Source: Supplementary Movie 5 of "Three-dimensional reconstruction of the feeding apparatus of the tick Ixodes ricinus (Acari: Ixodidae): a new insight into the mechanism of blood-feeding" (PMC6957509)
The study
The authors use X-ray tomography and serial-section scanning electron microscopy to build 3D models of the tick feeding apparatus, and animate how blood uptake and salivation might work.

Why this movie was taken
To watch the mouthparts of a living, unfed female tick after pilocarpine, a cholinergic drug used to induce salivation, was put on its back (5 µl of 5% in methanol on the dorsal scutum). The mouthparts sit in a glass microcapillary containing rabbit serum. They include the hypostome (ventral, bearing many recurved spines) and the paired chelicerae (dorsal). Colour light video through a stereo microscope; no fluorescent marker. Two parts follow one another: first a side view, 1 h after application; then a top view, 30 min after application, so the order is not chronological. No clock or scale bar is visible in the first and last frames; frame interval and playback speed are not stated. Many frames are repeats.

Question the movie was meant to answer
What, if anything, do the chelicerae do after pilocarpine application?

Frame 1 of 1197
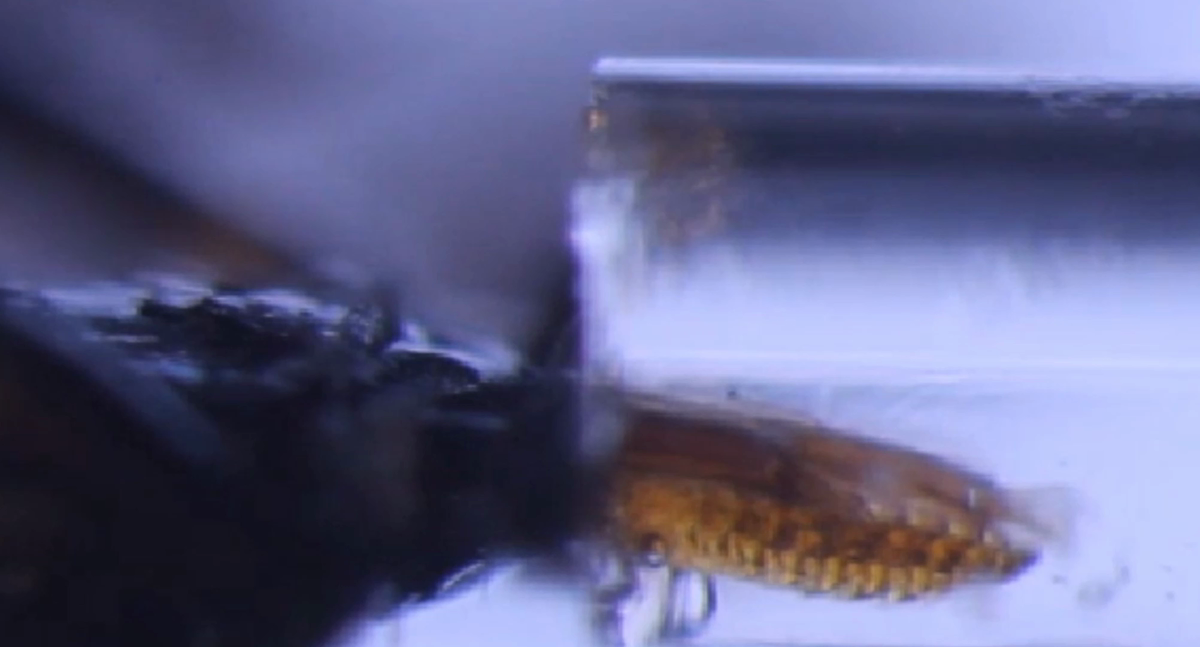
The tick's feeding apparatus is a piercing shaft built from two parts. The paired chelicerae, dorsal and darker here, carry cutting digits at their tips. The hypostome lies beneath them, and its rows of recurved spines, seen in profile along the lower edge, anchor the tick in skin. From other work, muscles retract the chelicerae and work the digits through tendons, while haemolymph pressure is thought to push the shafts out. In Ixodes, alternating cheliceral strokes cut the skin before both chelicerae flex together and pull the hypostome in. Blood and saliva then pass through the channel between chelicerae and hypostome.

Pilocarpine, a muscarinic agonist, triggers salivation indirectly: its receptors sit on axons running from the synganglion (the tick's central nervous system) to the salivary glands, and cutting that link blocks the response (PMC13022164). Similar excitation could reach the cheliceral motor system, so the experiment asks whether the chelicerae move without any host skin to cut.

One hour after dosing, the two chelicerae seem to be at different positions. A paler shaft, probably the farther one, reaches nearly to the hypostome's end, with a translucent fan at its tip that may be spread digits or secreted material. A darker shaft, probably the nearer one, ends about halfway along, leaving the upper teeth beyond it uncovered. One frame cannot show motion or salivation.

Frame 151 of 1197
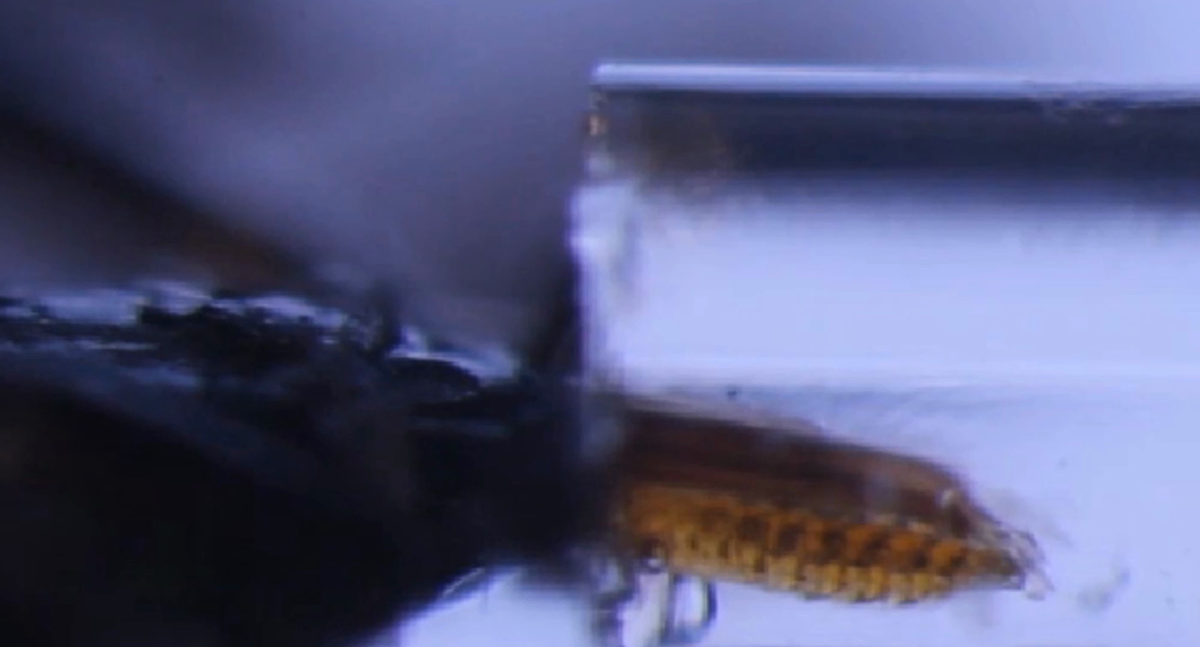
The chelicerae are moving, with no skin to cut, and they take turns. The farther, paler one draws back while the nearer, darker one shoots out past the hypostome's end. The nearer then slides back slowly, the farther reaches out above it and withdraws, and the nearer advances again and is now starting back. Because the spined hypostome holds its place, these are movements of the chelicerae themselves, not of the whole tick. Retractor muscles probably pull the shafts back and haemolymph pressure pushes them out, with pilocarpine-excited motor output a likely driver, although no untreated tick is shown for comparison.

Advance is quick and withdrawal several times slower, as expected if the backstroke is the muscle-driven pull. Each tip structure belongs to its own shaft. The nearer one arrives pointing forward, then swings down over the hypostome tip, as now, and stays there as its shaft retreats; the farther one opens into a fan as it retreats. That makes digits swung by their tendons more likely than secretion. No saliva flow is evident.

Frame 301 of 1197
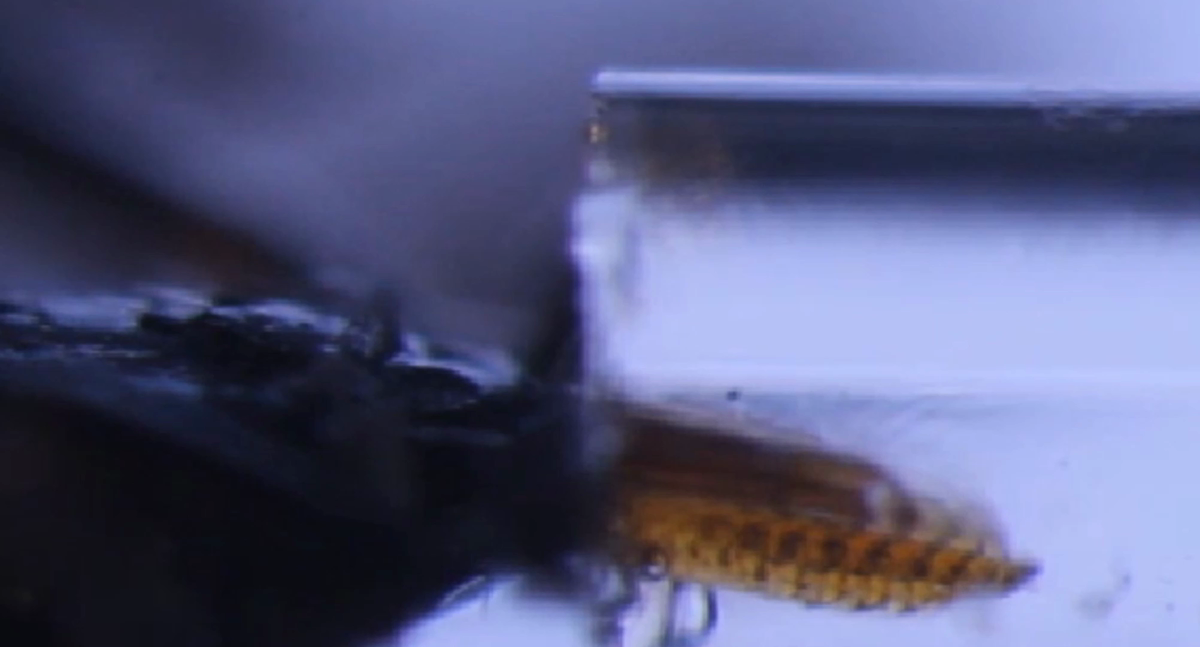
The chelicerae keep taking turns, through three more extensions: the farther one reaches out, then the nearer, then the farther again, and the nearer is now advancing once more. Each starts out while its partner is on the way back, and for a moment both digit sets are in view together, the nearer bent down over the hypostome tip and the farther pointing forward beyond it. Such regular exchange suggests two linked motor rhythms, probably in the synganglion.

Twice the slow withdrawals overlap until both shafts lie far back and the distal hypostome is bare, most deeply just before now. The retractors of the two sides are therefore active together for part of the cycle, and alternation is not simple opposition.

The digit postures belong to different sides. The nearer digits arrive forward, swing down and trail over the hypostome teeth during withdrawal; the farther digits arrive slender and forward, then fan out as their shaft draws back. Both may be the same outward swing, seen from opposite sides. No saliva release is visible.

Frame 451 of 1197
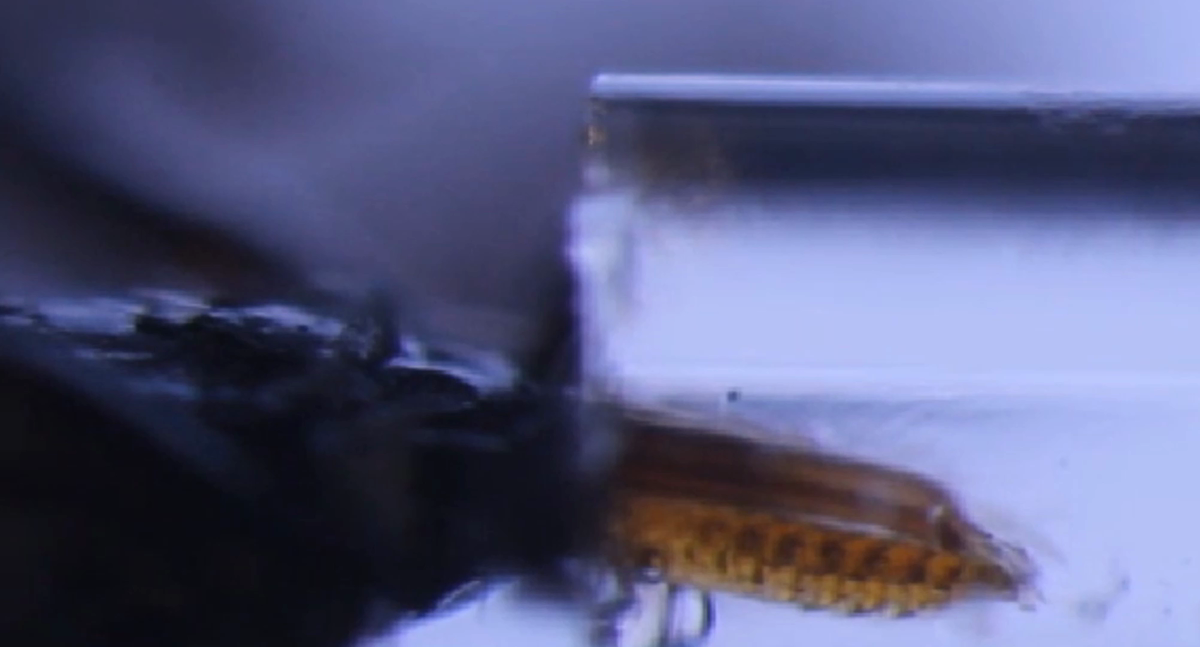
The chelicerae still alternate, one stroke of the nearer for one of the farther, now at a slower pace. The nearer completes its advance, swings its digits down over the hypostome tip and slides back. The farther then extends with its digits forward, and lingers and withdraws with them fanned. As that withdrawal ends, the nearer shoots out again, and it is now starting back with its digits bent down.

The two extensions look different because different chelicerae make them. When the nearer is out, its shaft lies close along the hypostome, with a pale line marking the gap between them. When the farther is out, the upper hypostome teeth are uncovered, and the dark end of the nearer shaft can be followed creeping back beneath it. This fits the alternating strokes known from skin penetration, here made with no skin to cut, so skin contact is not needed to produce the pattern. The motor program probably resides in the synganglion.

The hypostome stays put, and no saliva release is visible.

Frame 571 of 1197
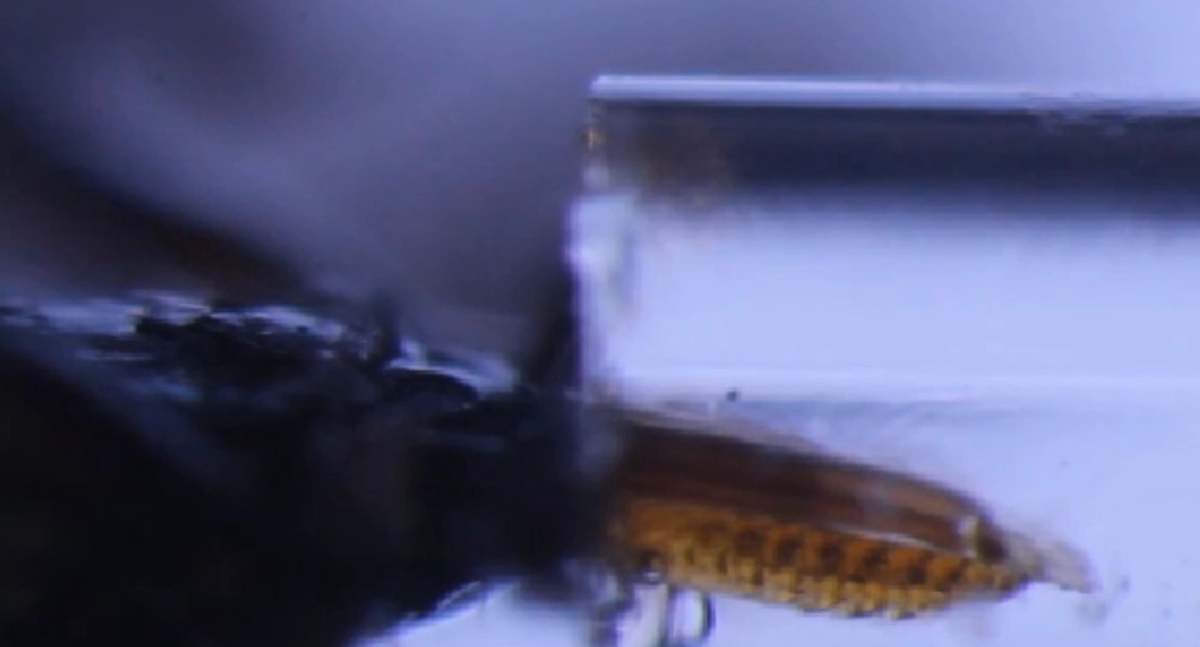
The chelicerae make one more exchange before the side view stops. The nearer draws far back with its digits trailing down over the hypostome teeth, more slowly than before, until both shafts are withdrawn. The farther then extends past the tip with slender, forward-pointing digits and withdraws, and the nearer advances again. Thus alternation holds throughout this view, while the interval between strokes has lengthened.

The digits prove partly independent of the shafts. The farther digits flare into a broad fan when their shaft has slipped back only slightly, so tendon-driven muscles are probably swinging them, rather than the shaft merely carrying them. The nearer digits still point forward now, at the end of their advance; in earlier strokes they bent down only after arriving. Digit posture therefore follows the stage of the stroke, not shaft position alone, which suggests a separately timed command. The hypostome stays still, and saliva release is not visible.

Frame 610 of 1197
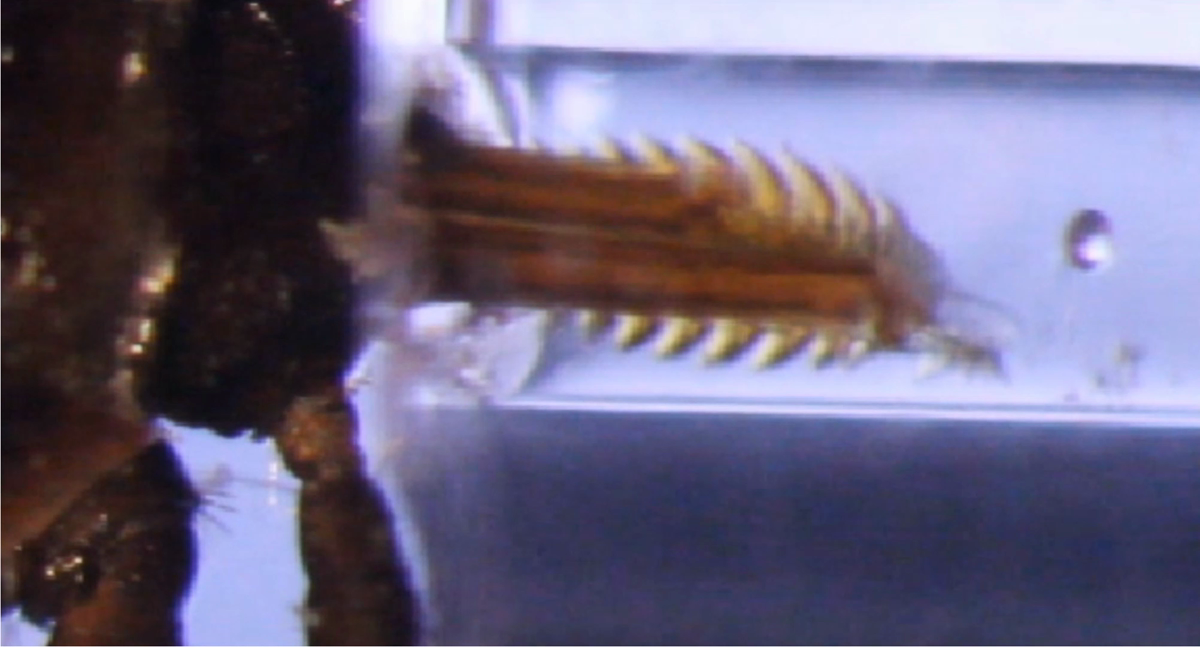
The two chelicerae, now seen from above, clearly take different positions at once, which supports the separate shafts read from the side. The side sequence ended on a held picture, which says nothing about whether the tick stopped. The movie now looks down on the mouthparts 30 minutes after dosing, an earlier stage than the one-hour side view. One chelicera, the tick's right if the image is not mirrored, reaches the end of the hypostome with its digits angled outward past the tip. Its partner stops a little over halfway, exposing the distal hypostome and its backward-pointing spines on that side.

Each shaft therefore probably has its own retractor, driven separately by the synganglion, so one can stay back while the other is out. A single view shows offset, not the order of strokes at this earlier stage. In skin, outward-angled digits would cut and grip tissue sideways.

The rounded body in the serum ahead may be a bubble or droplet, and its origin is unknown.

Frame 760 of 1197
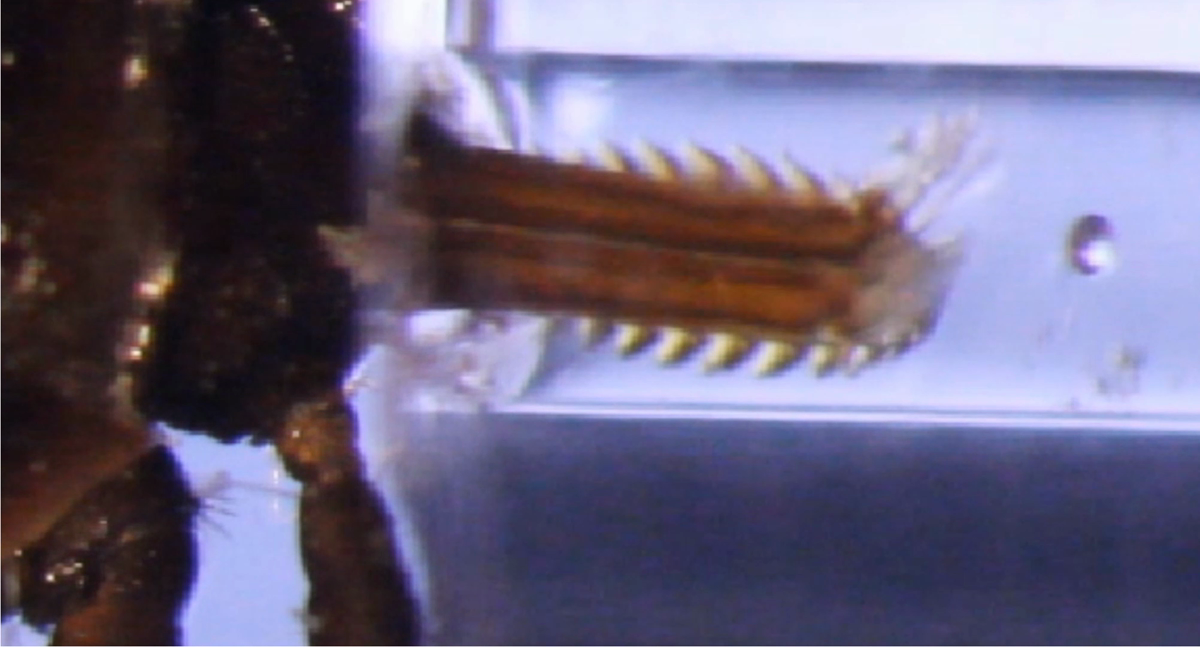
The chelicerae shift between moving together and moving out of step, so left and right are coupled only loosely. From the offset start, the left (if unmirrored) moves out to join the right, and both slide back side by side. They then extend almost together. The left withdraws first, and once both are back the left leads the next advance: it is now fully out while the right is still arriving. The left can thus lead as well as follow. The two sides probably receive separate but overlapping commands from the synganglion.

Each stroke pairs a fast advance with a withdrawal about two to three times as long, and each shaft travels a little over half the exposed hypostome. The digits swing outward near full reach, stay spread throughout withdrawal and fold only once the shaft is back. Now the left digits are flared while the right ones still lie forward, so the two sets are timed separately. In skin, this order would let folded digits slip in and spread ones pull.

Each deep withdrawal uncovers the hypostome's midline groove, probably the floor of the blood and saliva channel that the chelicerae roof over. The droplet ahead barely moves, and no saliva release is visible.

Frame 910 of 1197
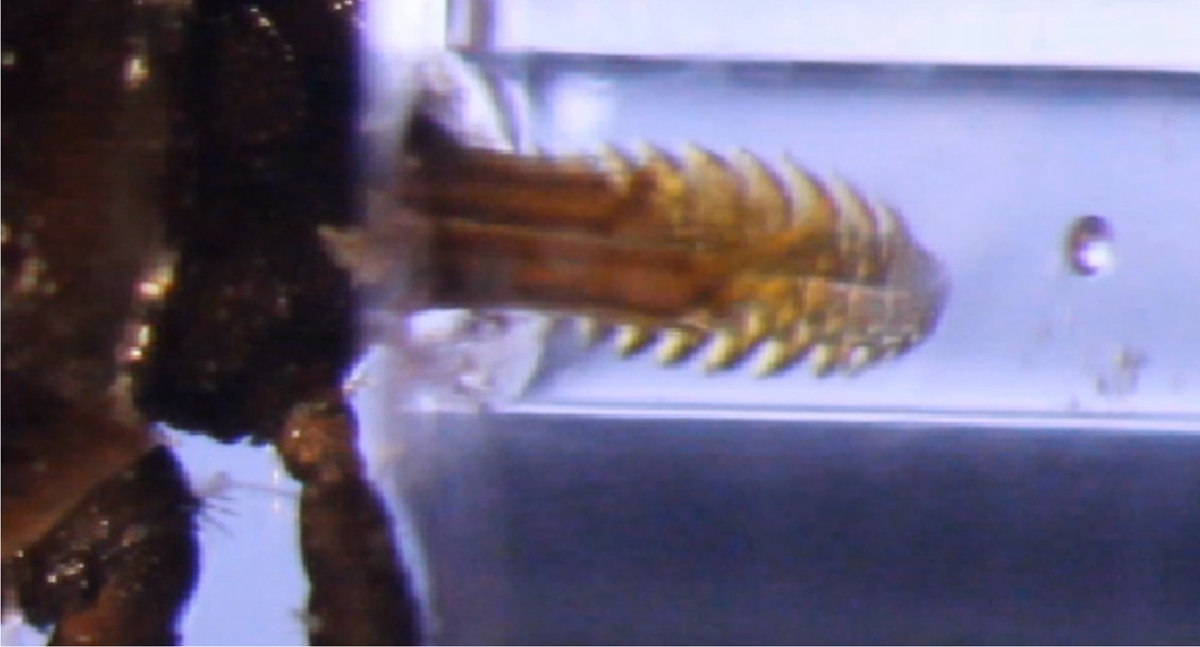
The chelicerae now exchange the lead, and the two sides no longer make strokes of equal size. The right (if unmirrored) finishes its advance, then swings its digits outward while the left draws back, and both end withdrawn. The right advances again first, and the left follows with a short stroke of about 60% of its usual travel, spreading its digits even so. As the right slides back, the left makes a full stroke alone. Both then withdraw, and the right is already starting out again.

The left therefore fits a partial and a full stroke around one right stroke, which suggests loosely coupled rhythmic circuits, probably in the synganglion, rather than a single alternating one.

The digits keep their working order. The right set arrives pointing inward, swings out after a short delay, stays spread during withdrawal and is tucked in before the next advance. In skin, spread digits would grip on the backstroke and tucked ones would slip forward; from other work, such pulling draws the hypostome inward. Here serum offers no grip, and the hypostome stays put. The droplet ahead also hardly moves, and no saliva release is visible.

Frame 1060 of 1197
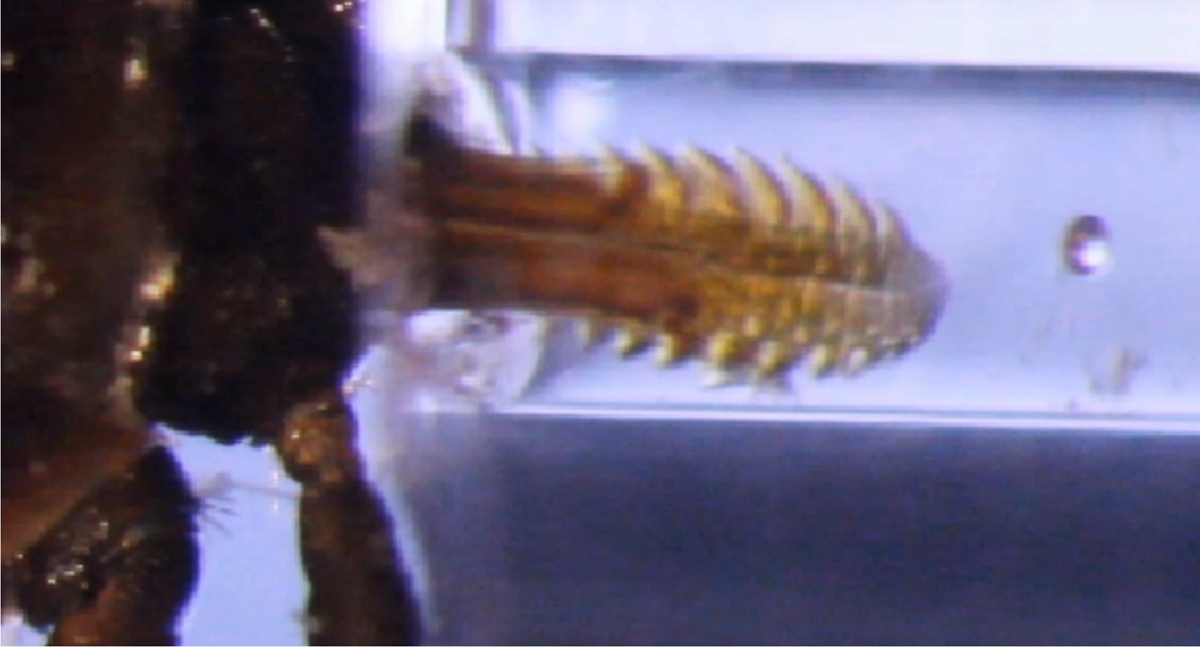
Both chelicerae keep the same stroke, tucked for the advance and spread for the backstroke, while the lag between them changes. The right (if unmirrored) advances with digits inward and swings them out; meanwhile the left makes only a short stroke and folds its digits again. The left then extends fully as the right starts back, so the right withdraws first. In the next cycle the right again leads out and the left follows, but this time the left withdraws first. Both are now back, the right still spread and the left folded.

The right holds its extended position longer than the left, so the order of withdrawal can differ from the order of advance. The right digits also wait at full reach before swinging out, whereas the left ones open as the shaft arrives, so the command to the digits is timed separately on each side, probably by the synganglion. The overlap points to two coupled rhythms with a changing lag, not strict alternation.

The hypostome stays nearly still, and neither the nearby droplet nor the serum shows clear evidence of saliva flow.

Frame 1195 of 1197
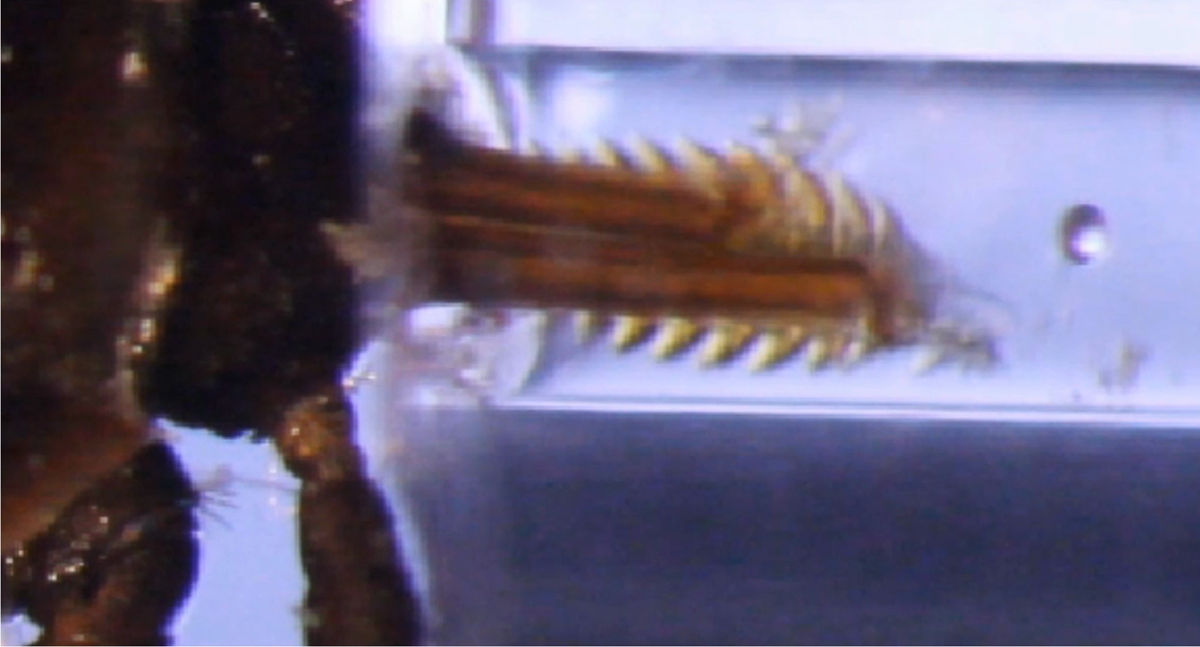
The two chelicerae drift through different phases because the left is now stroking faster than the right. The left (if unmirrored) makes three full strokes while the right makes two; the right advances about every 80 frames, the left about every 50, down from about 70 earlier in this view. The left first goes out alone while the right lies back. The right follows and holds its reach as the left withdraws, and the left extends again just as the right starts back. Both withdraw, then the right leads and the left follows. This fits two coupled rhythms running at different rates, probably generated in the synganglion, better than strict alternation.

The digit order holds on both sides: folded for the advance, outward near full reach and spread on the way back. The left is now part-way and spread because it has just been fully out and is already on its backstroke, which supports the grip-and-pull reading. The right is out with digits spread.

Pilocarpine-treated chelicerae thus stroke vigorously without skin in both parts, but causation needs untreated ticks. The hypostome stays put, and no saliva release is visible.

